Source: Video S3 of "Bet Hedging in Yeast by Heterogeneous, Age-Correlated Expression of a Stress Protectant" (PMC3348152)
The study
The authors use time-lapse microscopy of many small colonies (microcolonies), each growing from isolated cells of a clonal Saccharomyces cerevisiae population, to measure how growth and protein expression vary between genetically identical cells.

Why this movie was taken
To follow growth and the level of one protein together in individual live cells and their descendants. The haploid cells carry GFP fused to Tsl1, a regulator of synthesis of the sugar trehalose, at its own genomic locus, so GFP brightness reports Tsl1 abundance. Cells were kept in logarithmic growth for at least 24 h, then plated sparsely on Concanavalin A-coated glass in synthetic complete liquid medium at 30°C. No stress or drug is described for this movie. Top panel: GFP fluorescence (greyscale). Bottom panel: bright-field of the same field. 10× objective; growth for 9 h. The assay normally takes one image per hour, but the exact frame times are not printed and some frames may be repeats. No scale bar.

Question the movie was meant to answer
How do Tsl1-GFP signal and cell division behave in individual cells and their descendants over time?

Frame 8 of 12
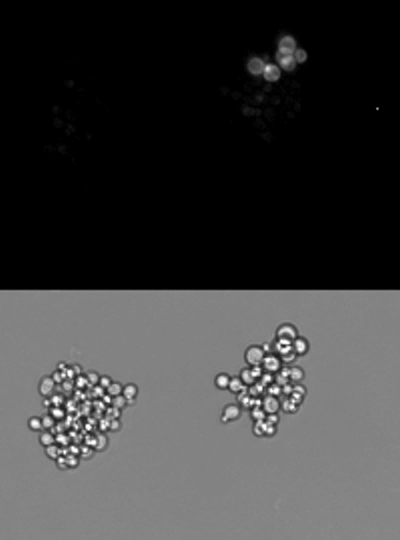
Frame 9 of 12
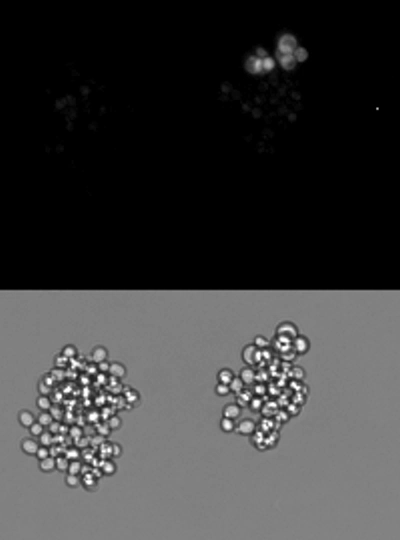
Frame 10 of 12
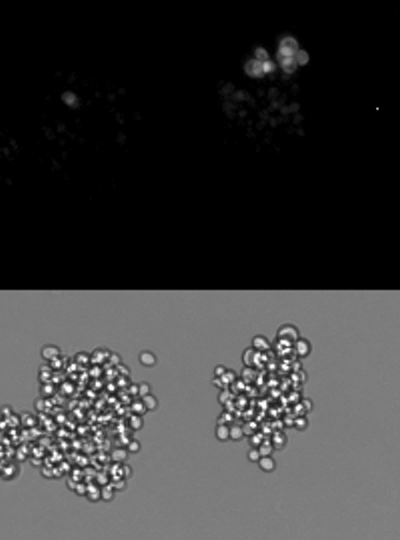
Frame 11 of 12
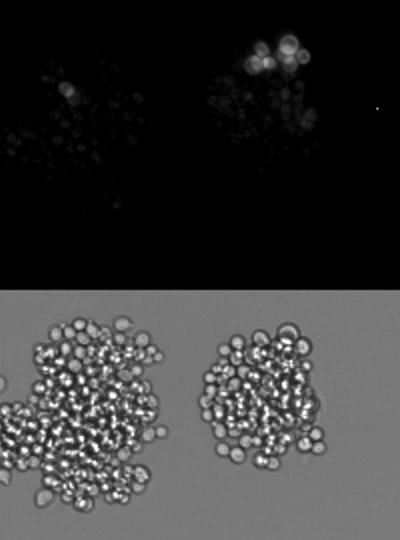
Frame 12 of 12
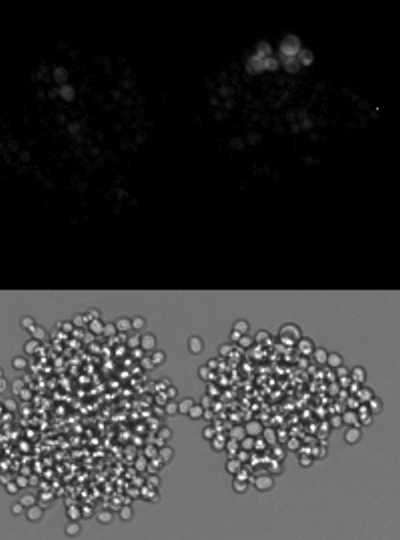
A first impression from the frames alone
A Tsl1-positive patch arises late where slightly brighter spots were already present, favouring local induction over immigration. Seen: faintly raised spots in frame 9 lie at about the same place as the clear patch of frame 10, and the patch stays close to that place in frames 11 and 12 while it resolves into a brighter and a dimmer body. The dense foreign-looking group is first visible touching the colony in frame 10, lower and further out. Inference: this timing and position favour a low-to-high switch within the dark lineage during growth, with a large rise over one frame interval. Alternatives are an immigrant, overlapping moderate cells, a focus change, or an autofluorescent dying cell. If real, the slow state can be entered from the fast lineage as well as left.

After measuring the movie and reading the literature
One cell brightens late in a dark colony
In one fast-growing, nearly dark yeast colony, a single bright spot of the stress-linked protein Tsl1 appears late in the movie; it is slightly more likely a cell that switched the protein on, as the source paper already reports for other colonies, than a bright cell that landed there, and the movie cannot settle which.

Yeast cells in one culture differ in how much Tsl1, a stress-linked protein, they carry, and high levels go with slow division. Did a nearly dark, fast-growing colony produce its own Tsl1-bright cell late in this movie?

The deciding test failed. Bright-field tracking cannot follow the patch from frame 9 to 10, although it follows the other colony's bright cells well. There is no second colour or viability dye. What follows about origin is inference from one event in one colony.

The bright patch itself is real. The colony's brightest spot is 14 display units in frame 8, 23 in frame 9, 76 in frame 10 and 83 in frame 11, and nothing else exceeds 16 in frame 10. It sits on the largest bright-field spot in the colony. The dimming in frame 12 affects the whole field. Gain did not jump, since the right colony changes by 2.5%. Stacking or a cell hidden out of focus is unlikely.

For a local origin, frame 9 was already raised at that place: only 1.6% of the colony had as much signal nearby. No particular precursor is identified, however; being this near to some spot happens by chance 25% of the time. The newcomers at the left edge are dim.

Against it, the brightest cell jumps 3.5-fold and then rises only 8%, as an arrival would. The culture is liquid, a foreign group arrives in the same interval, and a loose cell appears nearby. Isolated founders in 2 of 2 other movies rise from low to high Tsl1 over hours, but their largest single steps coincide with frame-wide changes, so they do not prove that a jump this fast can be induction. In those movies, 0 of 2 show a late bright cell in a fast dark colony. I put local induction at about 55% and a settling cell at about 35%.

Even if local, it is not new. The paper says fast-founded colonies occasionally produce a highly fluorescent, slowly dividing cell and marks two with arrows in Figure 2B. It uses Video S3 only for the opposite switch and does not mention this patch. A 2021 paper restates that the low-to-high switch can be rapid or late in grown microcolonies; a 2018 paper mentions switches both ways. This cell's division rate was not measured, so entry into a slow state is untested. This is an ordinary, unproven further example of a reported event.

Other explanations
1. A bright cell settled from the medium or an out-of-field colony: about 35%. For: liquid culture; a foreign group arrives in the same interval; a free cell appears near (147,68) in frame 10; step-then-plateau; possibly upper-layer body. Against: frame 9 co-location; no bright donor in view. The right colony's bright signal rises 105,422 to 108,096, which argues against a loss there but a loss could be masked by growth.

2. Autofluorescent dying cell: about 6%. No off-target channel or viability dye, so untestable. Weakly against: it persists for three frames with dimmer companions.

3. Stacking of dim cells: about 2%. The three brightest frame 9 cells sum to 4135, below 6353, and nowhere else in frame 10 exceeds 16.3. Background clipping prevents strict exclusion.

4. Cell hidden out of focus in frame 9: about 2%. Bright-field sharpness is steady (24.9, 25.4). Bringing the patch's peak down to about 10 units needs a blur sigma of about 11 px, judged too large for a colony a few layers deep.

5. Gain or exposure: under 1%. The right colony changes 2.5% from frame 9 to 10.

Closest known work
PMC3348152 (source, opened): nearest. Same strain, assay and transition, in text and Fig 2B; differs only in being other colonies, with emergence visible by 4 h.

PMC7876269 (opened at passages): says of the 2012 paper that low-to-high switching 'can occur very rapidly in the first 4 h or later in some cells of microcolonies that had already grown'. Same conclusion, including late timing; it found no effect of initial TSL1 level on growth.

PMC6241136 (opened at passages): 'occasional switches from slower growth to faster growth or vice versa'; ties Tsl1 heterogeneity to cAMP/PKA.

PMC3348148 (opened at passages): commentary; progeny of fast and slow cells both rebuild the growth range.

PMC3927587: abstract opening only, not opened.

Left as new: at most one further, unproven example at a later stage of a larger colony.

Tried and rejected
- Bright-field tracking of the patch from frame 9 to 10: failed (0.50 against 0.47; positive control 0.92).
- S4/S5 one-interval jumps as proof that fast induction occurs: withdrawn. Frame-wide changes contribute, and my earlier 'constant spot' control in S5 was not constant in aperture sums.
- My earlier statement that co-location is only weak evidence: revised. 24.8% for any spot, but 3.9% for the brightest and 1.6% for local signal.
- Focus hiding, right-colony donation and gain change: unlikely.
- Frame 12 dimming as decay of the patch: rejected, field-wide.
- Gaussian widths: unstable fits, not used.
- S4/S5 from frame 7 on: title card, then post-heat-shock, not used.

